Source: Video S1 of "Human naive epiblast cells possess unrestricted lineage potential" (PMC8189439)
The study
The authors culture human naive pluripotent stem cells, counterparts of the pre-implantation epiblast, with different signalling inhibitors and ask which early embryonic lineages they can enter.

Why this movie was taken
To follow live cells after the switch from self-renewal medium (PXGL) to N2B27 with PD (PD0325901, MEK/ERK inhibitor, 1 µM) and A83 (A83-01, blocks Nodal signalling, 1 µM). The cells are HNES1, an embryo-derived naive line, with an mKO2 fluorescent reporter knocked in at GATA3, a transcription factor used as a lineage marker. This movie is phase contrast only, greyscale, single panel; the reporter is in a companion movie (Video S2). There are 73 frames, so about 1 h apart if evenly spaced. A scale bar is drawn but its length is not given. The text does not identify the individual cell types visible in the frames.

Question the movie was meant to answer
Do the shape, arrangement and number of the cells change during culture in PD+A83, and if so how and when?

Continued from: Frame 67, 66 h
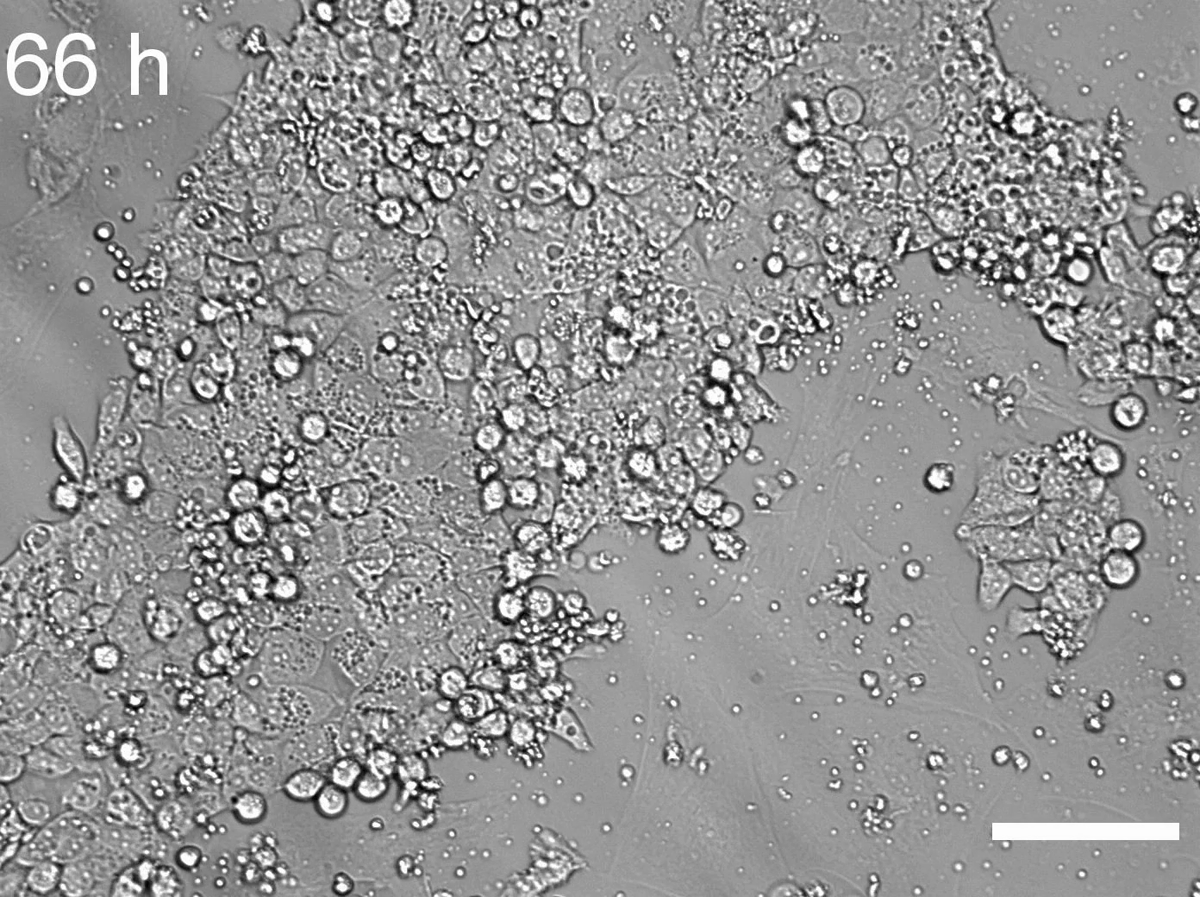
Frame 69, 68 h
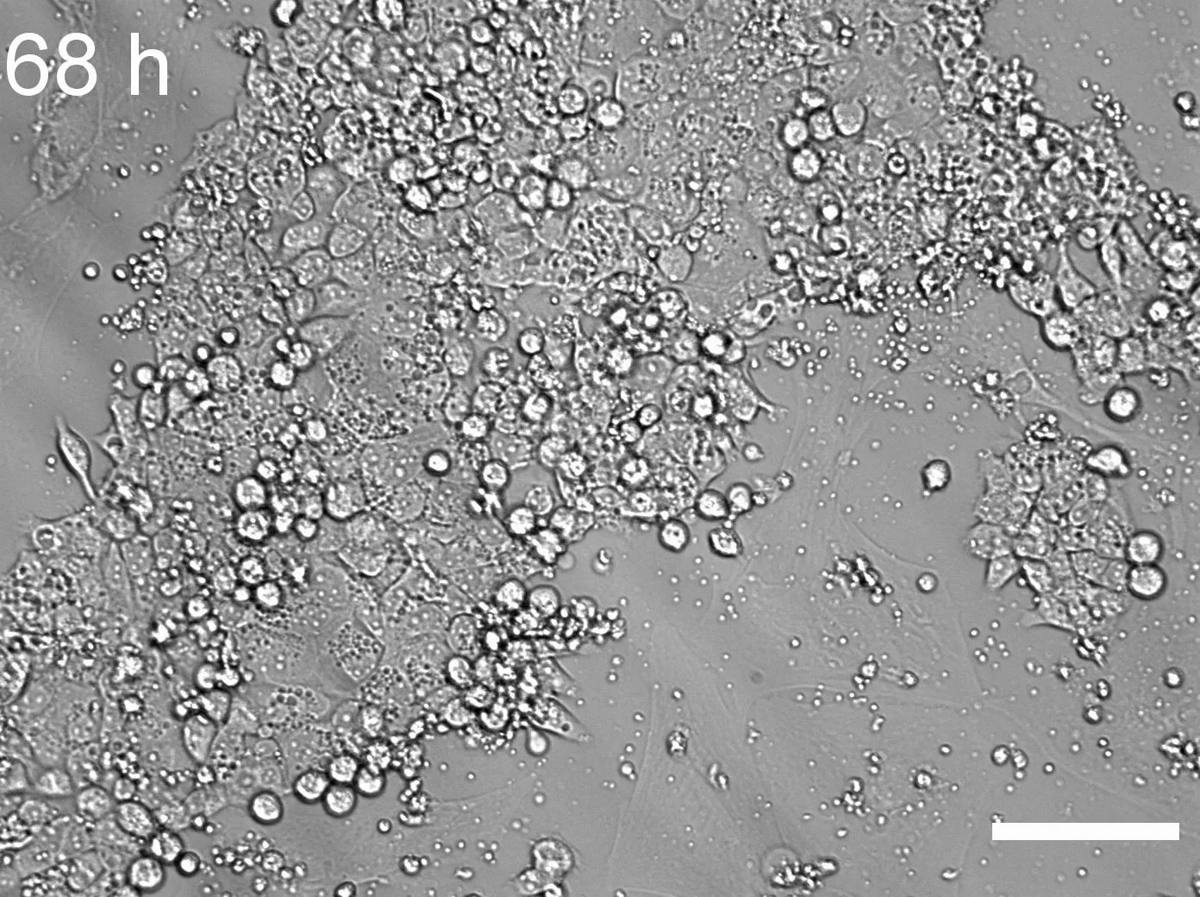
The culture is splitting further into flat cells that hold their places and neighbours that contract away from them. In the lower interior, broad cells keep their shapes, nuclei and clusters of round inclusions throughout, including one four-sided cell packed with them. Such stability suggests these are long-lived storage droplets or vacuoles in adherent cells rather than a prelude to immediate death.

Around them contraction continues. Near the right notch, cells draw into spindles by 68 h with gaps between them, and rounded cells at the lower right margin separate into two clumps, probably as contacts fail under cortical tension. The right-hand island's respreading does not last: its flat side pulls in by 67 h and is narrow and cleft by 68 h, while two outer spheres persist. The small clump near the bottom stays angular at 67 h, then becomes a rounded body within an hour.

No lumen re-forms at the collapsed cavity, unlike the repeated re-expansion known in blastocysts, though two hours may be too short. The strongly GATA3-positive body left at that site in the companion reporter movie stays in place, so the cells there have not simply washed away.

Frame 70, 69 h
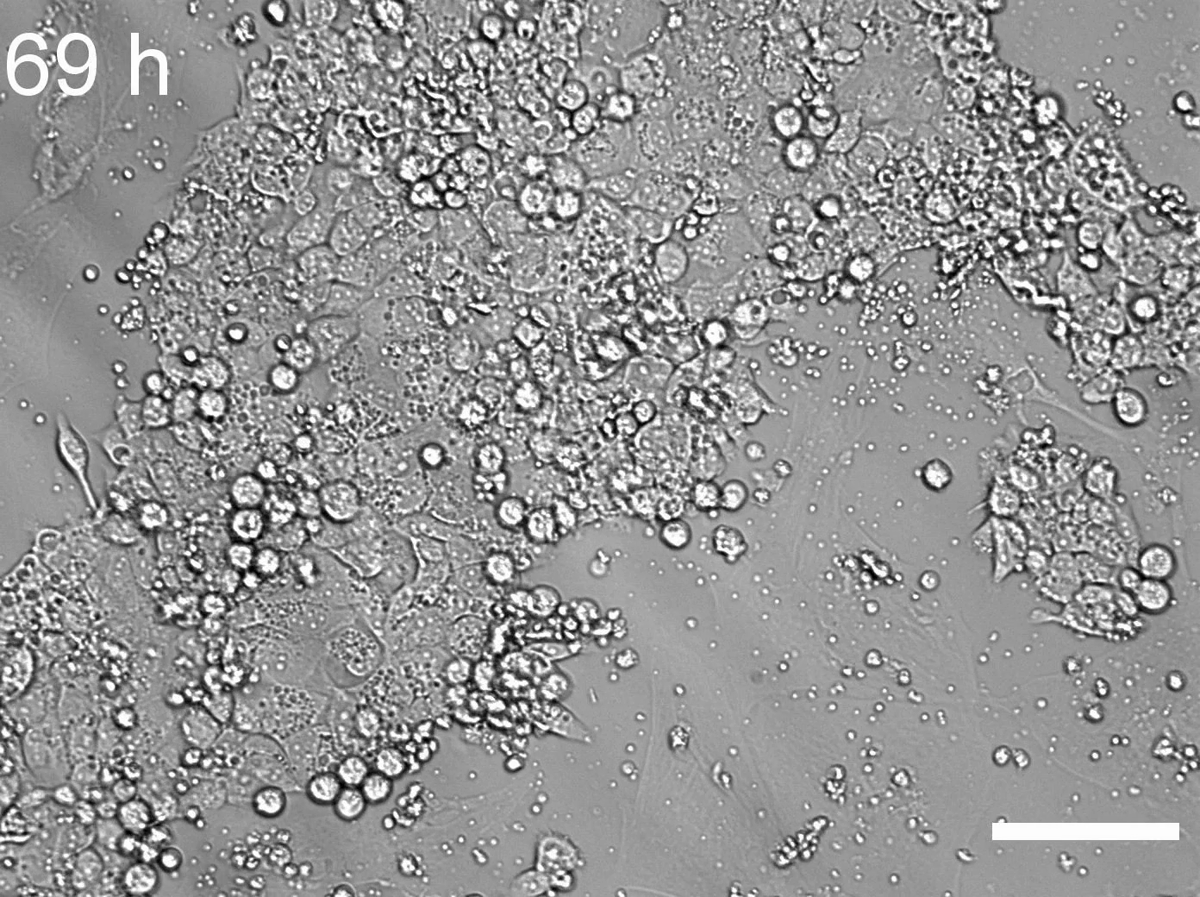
The sheet's quiet interior is now joining the contraction. The four-sided, inclusion-packed cell I used at 68 h as an example of stability draws its contents into an oval body within the hour, with a thin clear margin still around it. It probably contracts its cortex while its edge stays attached; early rounding before detachment or division is also possible. My 68 h claim that such cells hold their shape was therefore too strong, although neighbours with similar inclusions remain flat. Just above, flat cells gain sharp, curved borders, probably as tension strains their contacts, and a partly rounded cell beside the central rounded group becomes a smooth sphere.

The six rounded cells along the bottom margin, a cluster of five and one standing apart, keep their number without clear daughters, favouring weakened adhesion over mitosis. The right-hand island again reshapes: its flat side splits into pointed cells, its lower end spreads outward, and the two outer spheres remain attached. In the companion reporter movie GATA3 is now clearly stronger in the contracted side of the island than in the rest of it; thicker cells would also look brighter, so this need not mean unequal expression. No lumen re-forms at the collapsed cavity.

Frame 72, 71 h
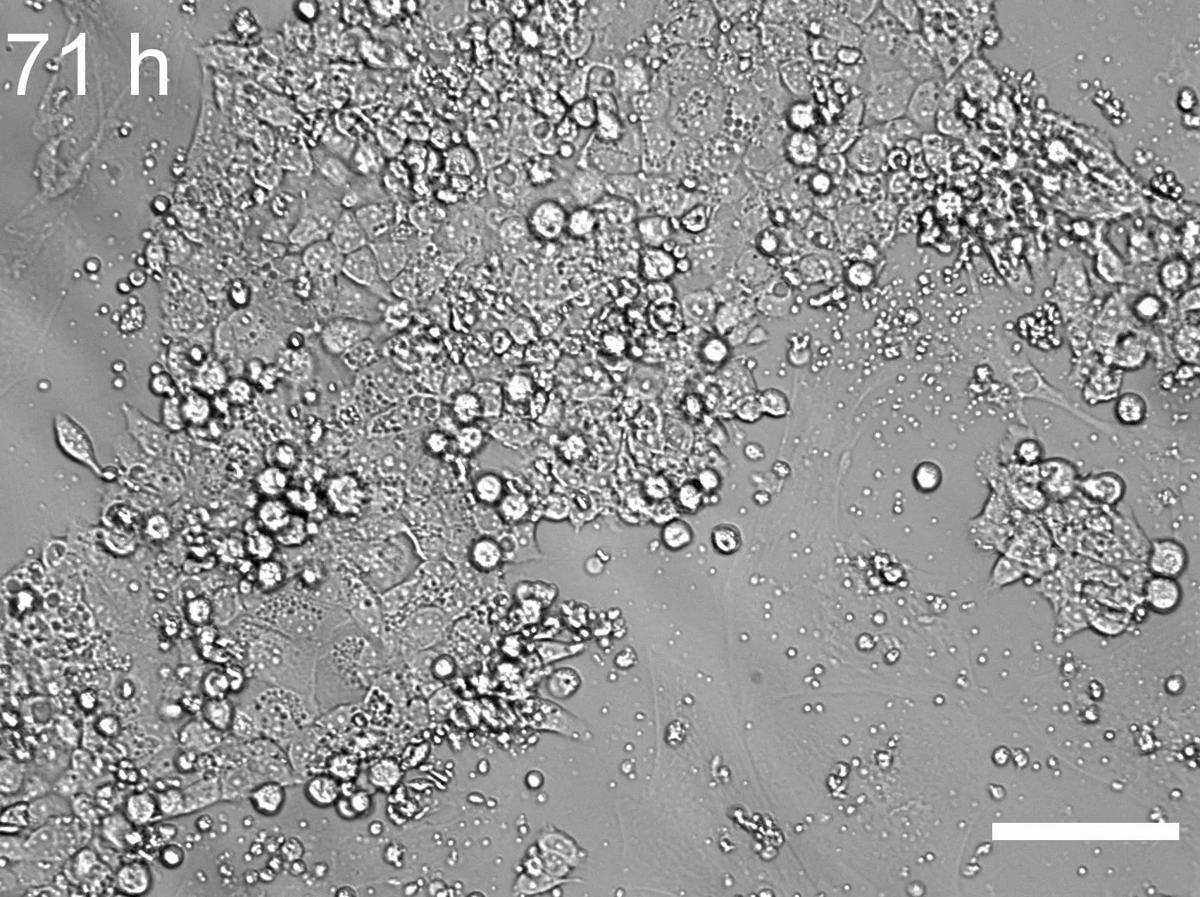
The sheet's interior contraction is partly reversing while its edges keep pulling in. The inclusion-packed cell that drew into an oval at 69 h loses its sharp outline by 70 h, and by 71 h its inclusions lie in a flat arc beside smooth, clear cytoplasm or substrate. It probably relaxed its cortex and respread without letting go, so the detachment or division I considered at 69 h now looks unlikely. Just above it, one flat cell keeps a sharp curved border, so local strain remains. The cell that became a smooth sphere beside the central group at 69 h does not recover: it is coarsely granular by 70-71 h, consistent with blebbing or death.

At the right notch, cells gather by 71 h into a dense refractile clump with spikes radiating toward open substrate, probably retraction fibres. Along the bottom margin about six rounded cells remain, with a bright fragment lying across one of them at 71 h and debris beside them, so their own death is not shown. The right-hand island is compact at 70 h; by 71 h its flat side and lower end extend pointed edges while cells along its top bulge into spheres. Its two outer spheres persist. Both sheet and island remain GATA3-positive in the companion reporter movie.

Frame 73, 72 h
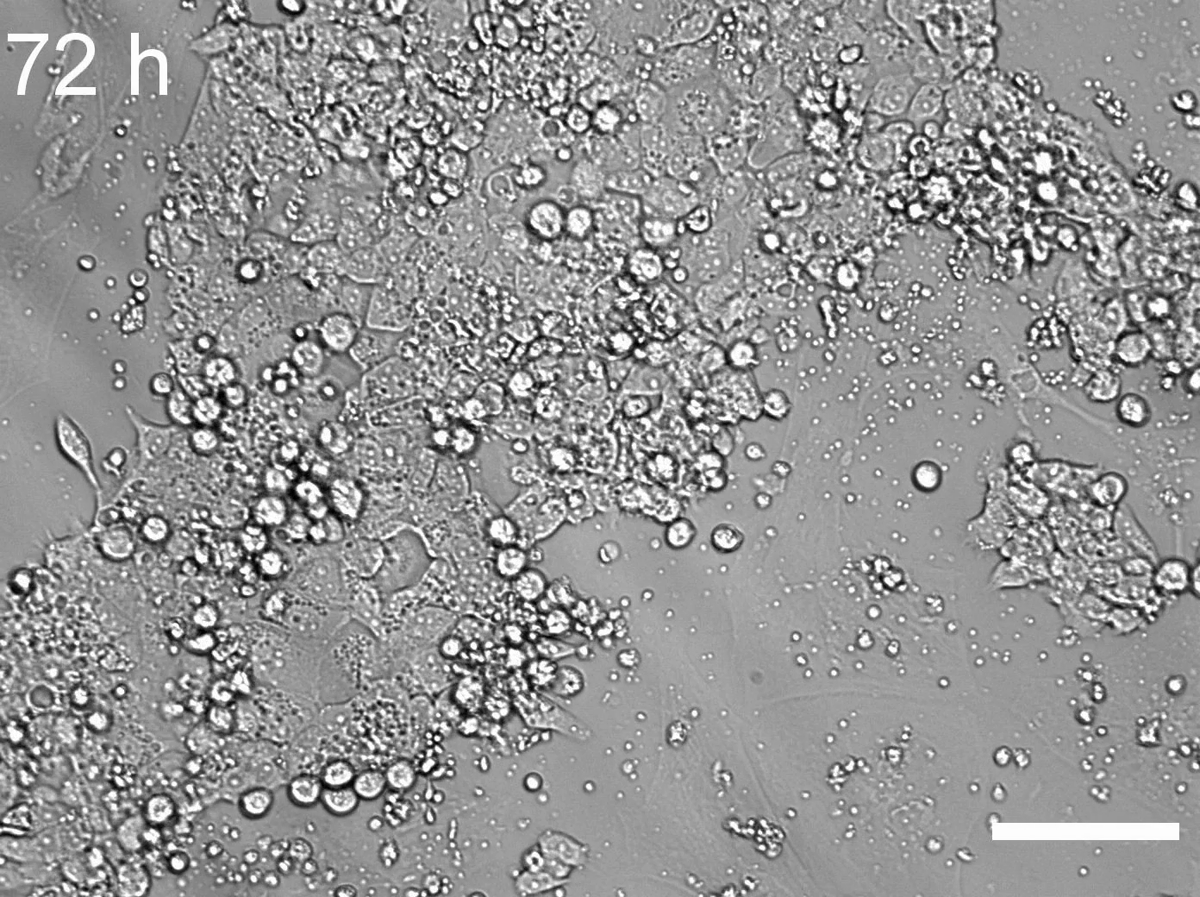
The sheet ends the movie still exchanging flat cells for rounded ones. Left of centre, a spindle-shaped cell becomes a sphere within the hour beside a widening gap, probably by retracting its edges. Nearby, the inclusion-packed cell stays spread, so its recovery holds, but the sharp-bordered cell above it now has a taut rim on both sides, suggesting a gap opening under tension.

Along the bottom margin the same six rounded cells are still smooth, now clear of the fragment that lay across one of them. Their constant number fits long-lived rounding with weak adhesion, with no sign that they divided. The right-hand island flattens some bulges along its top, while its two outer spheres shift outward and remain close to it.

Overall, this movie shows spreading, division and fusion into a sheet by about 35 h, then compaction, reversible contraction and increasing rounding and debris. Late cell number cannot be judged. In the companion reporter movie of the same field, GATA3 signal is now more than three times background in both the central sheet and the island, in flat as well as rounded cells, which supports trophectoderm-like entry, while the thin open-area cells stay dark. Without a control medium in this movie, the shape changes themselves cannot be credited to PD+A83 alone.

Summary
Human naive pluripotent cells, released from PXGL while MEK stayed blocked and Nodal receptors were inhibited, first built an epithelial-like sheet and then put it under contractile strain while switching on GATA3. Mostly single cells and small groups at 0 h spread and sealed to neighbours by 5 h. Divisions were visible from 6-14 h, and growth plus lamellar spreading joined islands into sheets by 23-32 h. The two largest fused at about 35 h, once the fibroblast-like cord between them disappeared.

Margins became smooth and inward-curving from about 36 h, and gaps opened inside the sheet from 41-44 h. From 46-50 h many cells became shorter, rounder and sharply bounded. The central gap closed mainly at 54-55 h, too fast for division, so existing cells probably respread or a blister settled. A round cavity appeared at about 50 h, swelled until 57 h and collapsed between 65 and 66 h. To 72 h, cells alternated between contraction and respreading while rounded cells and debris accumulated, some by clear fragmentation. Actomyosin tension competing with adhesion probably explains much of this.

The companion reporter movie (Video S2) shows the same field. GATA3 signal first rises in the central sheet at about 30 h and in the right-hand island at about 41 h, covers roughly a third of the tissue area at 41 h and four fifths by 53 h, and keeps strengthening to 72 h. With the known trophectoderm-inducing effect of PD+A83 (PMC8189436), this fits entry toward trophectoderm, though GATA3 alone does not prove it.

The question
Shape and arrangement clearly change: scattered, granular or blebbed cells at 0 h become low sheets with visible nuclei by 32 h, fuse by 35 h, and then become a mixture of flat, compact and rounded cells, as at 59, 66 and 72 h. The compaction is clearest at 48-50 h, after GATA3 has begun to rise.

Cell number rises early. Single cells become pairs at 6-14 h, a flat sheet cell divides at 20-21 h, and the right-hand island goes from two cells at 20 h to about six by 24 h, perhaps including one cell that joined it from a neighbouring blebbed mass. Its cells are still in mitosis at 45-47 h. Later numbers cannot be judged because cells overlap, detach and die. This movie has no control medium; the authors' text reports barely any reporter signal in PXGL or plain N2B27, which ties GATA3 to the inhibitors, but says nothing about shape.

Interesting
First, a separate island compacts at 48-50 h, close in time to the main sheet, and both are then GATA3-positive. This could mark a shared, time-dependent state change rather than crowding alone. Confidence is moderate, because medium ageing could also synchronise them. Vary plating density and refresh timing while tracking GATA3-mKO2 and junction proteins.

Second, the round cavity lasts about 16 h, grows to roughly one and a half times its early diameter, has a GATA3-positive wall and collapses within an hour. A pressurised trophectoderm-like cyst is favoured, since PD+A83 yields such cysts in suspension (PMC8189436), but a vacuole inside one cell remains possible, so confidence is moderate. Confocal imaging with ZO-1 and an apical marker, fluid dyes and ouabain to block the sodium pump would separate these.

Third, some cells contract and respread within hours, including the inclusion-packed cell at 69-71 h, and six cells on the bottom margin stay rounded from 65 to 72 h, so rounding is not always death or mitosis. Flat and rounded cells both carry GATA3, so the two behaviours do not simply follow the marker. I am confident in the reversal but not its cause. Image live actin, histone and caspase reporters with and without a ROCK inhibitor; a neutral-lipid dye would identify the inclusions.

